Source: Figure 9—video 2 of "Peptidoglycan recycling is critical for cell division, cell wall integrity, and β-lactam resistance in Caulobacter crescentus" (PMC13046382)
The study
The authors examine how this bacterium takes up and reuses fragments of its cell wall (peptidoglycan), using gene deletions, enzyme assays, metabolomics, proteomics and microscopy. C. crescentus naturally makes a β-lactamase, BlaA, which breaks down ampicillin.

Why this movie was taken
It follows a deletion mutant, ΔamiR (strain PR033), lacking an AmpD-like amidase assigned to the recycling pathway; a companion movie shows wild type. Exponentially growing cells were put in a microfluidic flow cell at 28 °C, under constant flow of rich PYE medium for 3 h, then PYE with 20 µg/mL ampicillin for 5 h. Single panel, greyscale, no fluorescent marker. The caption says phase contrast but the methods say DIC, and the frames look like DIC. Images every 5 min for 8 h; the printed clock runs from 0 to 480 min, and a label gives the ampicillin concentration. Scale bar 5 µm. The paper does not name the square object near the centre.

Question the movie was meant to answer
How do ΔamiR cells grow, divide and look before and after the switch to ampicillin medium?

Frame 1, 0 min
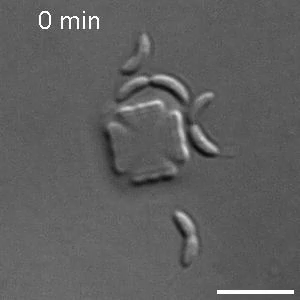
Each crescent is a *Caulobacter crescentus* cell enclosed by peptidoglycan, the mesh that bears turgor. To grow, the cell must cut this mesh and insert new material, and to divide it must build septal wall at midcell. The cutting releases fragments, which Gram-negative bacteria import and recycle into wall precursors. AmpD-like amidases typically strip the peptide from the imported sugar, and AmiR is assigned to this pathway, so these ΔamiR cells should recycle poorly. Ampicillin blocks the penicillin-binding proteins that crosslink new wall, while BlaA hydrolyses the drug. The switch at 3 h therefore asks whether losing AmiR weakens the cell's ability to keep building wall under ampicillin. In some other bacteria, losing AmpD instead raises β-lactamase, so the direction is not obvious beforehand.

At 0 min, in drug-free PYE, the cells look healthy. They keep the normal curvature and smooth, even width, without bulges or filaments. Several are at late division stages: the cell below the central object and the uppermost one narrow at midcell, and the pair arching over the object is joined only at a deep constriction or has just separated. One cell carries a thin polar stalk, so polar development is intact there. The square is probably a flow-chamber post. Growth rate cannot be judged from one frame.

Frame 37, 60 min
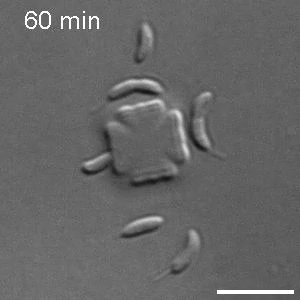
The ΔamiR cells are growing and dividing in drug-free medium, so they can still build side wall and complete septa without AmiR. The pairs over and beside the central object had separated by 10 min, leaving one cell of each. The lower cell's daughters parted between 20 and 25 min, and the uppermost cell's between 40 and 45 min.

The cells left over and beside the object then lengthened by roughly a third to a half in 50 min, keeping their width and curvature, and both may be starting to narrow near midcell. Import from rich medium and new precursor synthesis probably cover any recycling deficit.

Thin stalks now show on several cells. Where the pole is visible, the stalked daughter stays, presumably held by holdfast. The sisters from over and beside the object leave, probably carried off by flow, whereas the lower cell's sister settles nearby and elongates. The uppermost cell's daughter lies just below its mother at 45 min, so it is probably the cell lodged against the object's side by 50 min.

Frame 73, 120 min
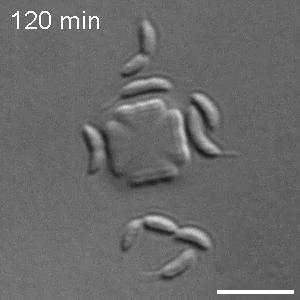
The ΔamiR cells complete a second round of division in drug-free PYE. The stalked cells over and beside the central object, which last divided by about 10 min, pinch deeply by 80 min and release daughters between about 90 and 100 min. Their roughly 85–90 min cycle is close to that of wild type: a stalked cell in the companion movie needs about 80 min under the same conditions, and a mean of 73 min is reported in PYE at 31 °C (PMC4894450). The narrowing suspected beside the object was therefore a real constriction. The uppermost and two lower cells also reach deep constriction or separation; their hinged halves suggest that only a small link or polar contact remains. The two lower families merely touch, so they are not one unseparated chain.

The stalked cell over the object lengthens soon after division, as expected because stalked daughters normally re-enter the cycle at once. Its sister has gone, whereas the other object-side cell's daughter folds alongside it and stays, presumably stuck. The cell on the opposite side also lengthens and begins pinching. Without ampicillin, losing AmiR leaves no visible defect in elongation or septation here.

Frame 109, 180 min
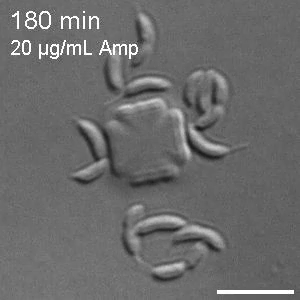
The ΔamiR population enters ampicillin while still growing and dividing, so this frame is the drug-free endpoint. The label has only just appeared, and nothing seen so far can be credited to the drug.

The stalked cells over and beside the central object complete another division by about 150–160 min, only 60–70 min after their last. The earlier 85–90 min figure is therefore not a fixed cycle length. Stalked cells normally skip the swarmer's pre-replication delay, but three divisions are too few to define a rate. The cell on the opposite side also separates its daughter by about 160 min, though the two still touch.

More daughters now stay: several, including the one from over the object, gather in an overlapping cluster beside it, perhaps through polar adhesion. The uppermost cell's daughter has swung to the stalked pole of the cell below and lengthened there.

The lower families elongate, and the lowest stalked cell appears to be pinching or dividing. Cells thus meet the drug at different stages, some building side wall and others septum, with normal width and no bulges.

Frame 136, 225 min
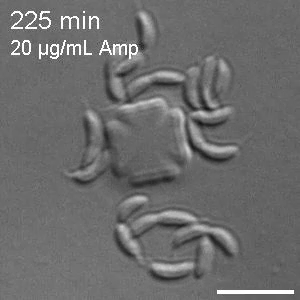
The ΔamiR cells keep building side wall and septa through the first 45 min after the switch, so ampicillin, if it has fully reached them, has not yet stopped either process. The stalked cell over the central object lengthens by roughly a quarter and begins to narrow near midcell by 225 min. It last divided before the switch, so this constriction probably began in drug medium. By contrast, the uppermost cell and the left lower cell were already pinching; their daughters now part or fold aside, which shows only that septa already under way could be finished. The lowest stalked cell's suspected division is borne out too, its daughter standing clear at its end.

The clustered daughters also elongate and spread side by side. No cell bulges, widens or lyses. BlaA in the periplasm is probably destroying enough drug to keep crosslinking going, but a delay in exchanging the medium, or wall damage that builds slowly, would look the same this early.

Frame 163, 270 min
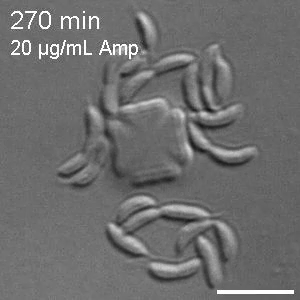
The ΔamiR cells still elongate and constrict after 90 min in ampicillin medium, but separation now seems to be coming later. The narrowing over the central object was a real constriction: that cell pinches deeply and its halves hinge apart by about 260 min. It last divided by about 150–160 min, so this round has taken at least 110 min, against 60–90 before. The cell beside the object, which divided at about the same time, narrows off-centre from about 245–250 min and has grown to roughly 5 µm without parting. On the opposite flank the lower half of the stalked cell folds outward at a waist by about 245 min, yet stays against its partner. In the lower group, the arched cell deepens its waist, the left cell lengthens and notches, and the right-hand daughter lengthens markedly.

Side-wall growth outlasting timely septation could mean that ampicillin is partly inhibiting septal crosslinking despite BlaA, though a few cells and crowding cannot settle this. One clustered daughter looks broad at its middle, possibly early wall weakening, but overlap or tilt could also explain it. No cell has visibly lysed.

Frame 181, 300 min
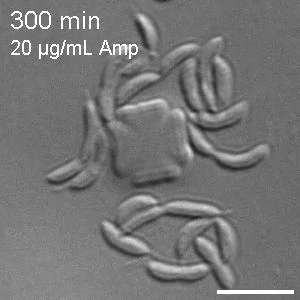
Most ΔamiR cells keep elongating after two hours in ampicillin medium, while septa form but close slowly. The cell beside the central object shows this best: it reaches roughly 6 µm, yet its halves remain joined at the waist visible at 270 min. It last divided by about 150–160 min, so this round has lasted at least 140 min, strengthening the case for delayed separation.

In the lower group, the right-hand daughter develops a clear waist from about 285 min, so new constrictions can still begin. The stalked arched pair lengthens without parting, while the neighbouring curved cell folds to a sharp angle at its waist, its halves still touching. The left cell's notch deepens, and the bottom cell grows by about a fifth without a definite waist. Ampicillin that escapes BlaA is probably slowing septal crosslinking more than side-wall growth; cephalexin, which inhibits the divisional enzyme PBP3 (FtsI), likewise elongates growing Caulobacter (PMC11026435).

Growth is not universal: the uppermost stalked cell has stayed near 2.5 µm since 225 min. The clustered daughter suspected of bulging now looks more even in width, weakening the idea of local wall failure. No tracked cell visibly lyses.

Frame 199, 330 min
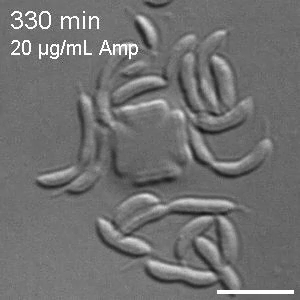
The ΔamiR cells keep adding side wall after 2.5 h in ampicillin medium, and septation is slowed rather than abolished. Over the central object, the two halves that had hinged apart by 270 min come fully clear: the sister swings upright between about 315 and 325 min, leaving a gap. The last link, septal wall or just polar contact, therefore outlasted the visible pinch by some 50 min.

The cell beside the object is still joined at its waist at least 170 min after its last division, while its outer half lengthens and curves. In the lower group, the arched cell and right-hand daughter also stay linked at deep waists. The bottom cell grows to nearly 5 µm and begins to narrow near midcell, so constriction can still start. Residual ampicillin is probably hindering late septal synthesis or splitting.

One pale curved cell in that group looks slightly granular, with a small dot at its end, possibly early envelope damage, though focus or overlap could explain it. No tracked cell visibly lyses.

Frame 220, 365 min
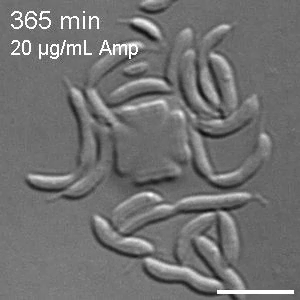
Most ΔamiR cells keep building side wall three hours into ampicillin medium, but late septa still seldom resolve, so the mass they add goes into long linked pairs. The cell beside the object bends more sharply at its waist, and its inner half lengthens by about a quarter; it now measures roughly 8 µm and remains joined more than 200 min after its last division. In the lower group, the arched cell's halves and the right-hand daughter also stay linked, while the bottom cell exceeds 5 µm with only a shallow waist.

Constriction is not blocked everywhere: in the upper-left group, two halves fold to a sharp angle around 340–355 min, showing a deep waist. BlaA is probably sparing enough side-wall crosslinking for growth while residual drug hinders septal completion or splitting.

The uppermost stalked cell and the very short daughter it released about 205–215 min do not share in this growth: they stay near 2.5 and 1.8 µm, perhaps arrested by damage. A small dot has sat on one clustered cell since about 335 min, of unclear meaning. The pale curved cell now looks smooth, weakening the idea of envelope damage. No tracked cell visibly lyses.

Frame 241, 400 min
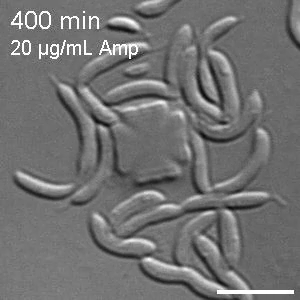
Most ΔamiR cells keep building side wall after 3 h 40 min in ampicillin medium, and some delayed septa now reach a very deep constriction. The cell beside the object folds at its waist from a bend into a sharp V, mostly from 370 min onward. Only a narrow link or polar contact can remain, some 240 min after its last division. The inner half now measures about 4 µm and the outer half more than 5 µm, as long as the whole cell at 270 min, so growth has run far ahead of separation.

New constrictions still form, even within pairs whose first link is unresolved: the straight stalked half of the lower arched pair reaches nearly 6 µm and gains its own midcell waist. A half that starts a new division round probably already behaves as a separate cell. The bottom cell lengthens to about 6 µm, yet its waist stays shallow. Ampicillin left by BlaA therefore probably delays septation at more than one stage.

The dot on the clustered cell persists, still unexplained. The uppermost cell and its short daughter still show no growth. No tracked cell visibly lyses. A large rounded body entering the field's edge is too cut off to identify.

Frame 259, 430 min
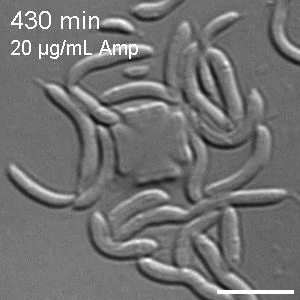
Most ΔamiR cells go on inserting side wall more than four hours into ampicillin medium, while their late septa still fail to release daughters. The straight stalked half of the arched pair lengthens to more than 6 µm and bends at the waist seen at 400 min, so that second constriction has probably deepened.

Growth without dispersal crowds the cells. The inner half of the folded cell, lodged along the object's side, lengthens to more than 4 µm and buckles into an S between about 415 and 430 min, probably from compression between object, cluster and partner, although a new constriction could contribute. Its pole and that of the outer half now look rounded side by side at the V. These two may thus be separate cells held in contact, or joined by only a thin link.

The "rounded body" at the edge proves to be the flank of a long, smooth cell looping into view. About 4 µm shows without a waist, so it may be a filament, not a swollen cell. Small dots remain on the clustered cell and on one arm of the folded lower pair, of unclear meaning. No tracked cell bulges or visibly lyses, as expected if BlaA still protects side-wall crosslinking.

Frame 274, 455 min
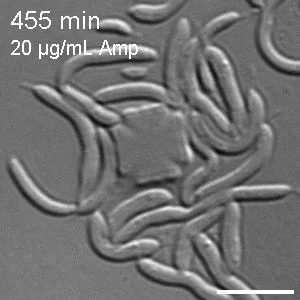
Most ΔamiR cells still elongate after about 4 h 35 min in ampicillin medium, and another probable septum narrows enough to act as a hinge. The inner half of the V-folded cell goes from a soft S to a sharp fold near its own middle, mostly between about 440 and 450 min. An evenly stiff wall should bow rather than fold at one point, so a midcell constriction now seems more likely than compression alone. It would be a second division round in a half whose first partner has not yet moved away, as in the stalked half of the arched pair. Crowding probably supplies the bending force: the U-shaped cell above sags toward it, and the outer half alongside lengthens by roughly a tenth.

Release still lags. The inner and outer halves still meet at the V, and the stalked cell below the object remains joined at its waists. In the upper-left pair, the half lying against the object also narrows near midcell. The long cell at the field's edge brings more smooth flank into view, consistent with a filament, though other cells cross it at the border. No tracked cell bulges or visibly lyses, consistent with BlaA sparing side-wall crosslinking while residual drug probably delays septal completion.

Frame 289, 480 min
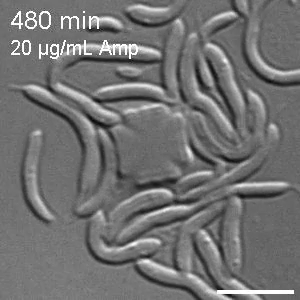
Most ΔamiR cells end five hours in ampicillin medium still elongating, and at least one late separation finally resolves. On the flank opposite the crowded cluster, the outer half that folded out from the stalked cell at about 245 min still touches its partner at 455 min, then comes free by about 460–465 min and swings nearly upright. It is about 6 µm long, so growth ran far ahead of its separation. The faint trace across the gap is probably the stalk of the neighbouring cell, which ends there.

The lower part of the inner half swings flat beneath the object, leaving at most narrow links on either side of it. The cell over the object, clear of its sister since about 325 min, reaches about 5 µm without a waist. The edge cell shows at least 6 µm of smooth flank, but is crossed by others at the border. Other pairs stay joined. The uppermost cell and its short daughter end as small as at 300 min.

Tiny dots remain unexplained. No tracked cell bulges or visibly lyses. In the companion movie, wild-type cells given the same exposure keep dividing into short crescents, mostly about 2.5–4 µm. BlaA probably spares enough crosslinking for growth here, while losing AmiR probably leaves division more exposed to residual drug.

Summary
*Caulobacter* grows by cutting its peptidoglycan and inserting new wall, and divides by building septal wall. ΔamiR cells should recycle the cut fragments poorly. In drug-free PYE (0–180 min), they nonetheless lengthened, pinched and separated with normal curvature and width; tracked stalked cells divided after roughly 60–90 min, against about 80 min for a wild-type stalked cell in the companion movie. Import and new synthesis probably covered the deficit.

After the ampicillin switch at 180 min, septa already under way closed and side wall kept growing. By 270 min separation lagged, and by 300 min the cell beside the central object was still joined at least 140 min after its last division. Between 300 and 480 min, most cells became long, waisted pairs; deep waists folded like hinges, and some linked halves gained a second waist of their own. A few separated late, at about 315–325 and 460–465 min. A smooth, probably filamentous cell entered after about 380 min. The uppermost cell and its short daughter stopped growing. No tracked cell bulged or lysed. Residual drug escaping BlaA probably hinders septation more than elongation.

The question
Before ampicillin, ΔamiR cells grow and divide repeatedly as short, smooth crescents, singly or as predivisional pairs (0, 120 and 180 min). In ampicillin medium most keep elongating, but division slows and separation often fails within the recording. Cells become long, linked and crowded, without bulging or visible lysis (300, 400 and 480 min). In the companion movie, wild-type cells under the same switch keep dividing and stay mostly about 2.5–4 µm long at 480 min, even though they become at least as crowded and equally old. Age and crowding alone therefore do not explain the defect; losing AmiR probably makes division more sensitive to ampicillin. This rests on one field per strain, with no mock switch or complemented mutant, and recycling and BlaA activity are not visible here.

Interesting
1. Halves of linked pairs keep lengthening after deep constriction, waists fold sharply (from about 260 min), and at least two halves form a new waist before the first link resolves (about 400 and 440–450 min). The cytoplasms may already be separate while septal wall splitting or outer-membrane closure fails. Folding and second waists are clear, but compartmentalisation is a guess: *Caulobacter* chains can have fused or unfused inner membranes, depending on the mutant (PMC5607218). Photobleaching a cytoplasmic fluorescent protein on one side, plus electron cryotomography of waists, would test this.

2. The uppermost cell divides at about 205–215 min. It then stays near 2.5 µm, while its daughter shortens slightly from about 2.2 µm and remains near 1.8 µm to 480 min, although neighbours lengthen. Both sisters seem arrested but not lysed, perhaps because the drug damaged a late septum or their envelope. Confidence in the lack of growth is moderate, since tilt affects the short cell, and low for the cause. A viability dye, fluorescent D-amino acids and drug washout would help.

3. The smooth edge cell and the cell over the object (about 5 µm by 480 min) lack visible waists, unlike the linked pairs, so the drug may stop division at different stages, perhaps reflecting cell-to-cell differences in BlaA. Confidence is moderate for the two forms and low for the cause; the edge cell's history is unseen and it is partly crossed by others. Tracking FtsZ, FtsI and a BlaA reporter in single cells would test it.

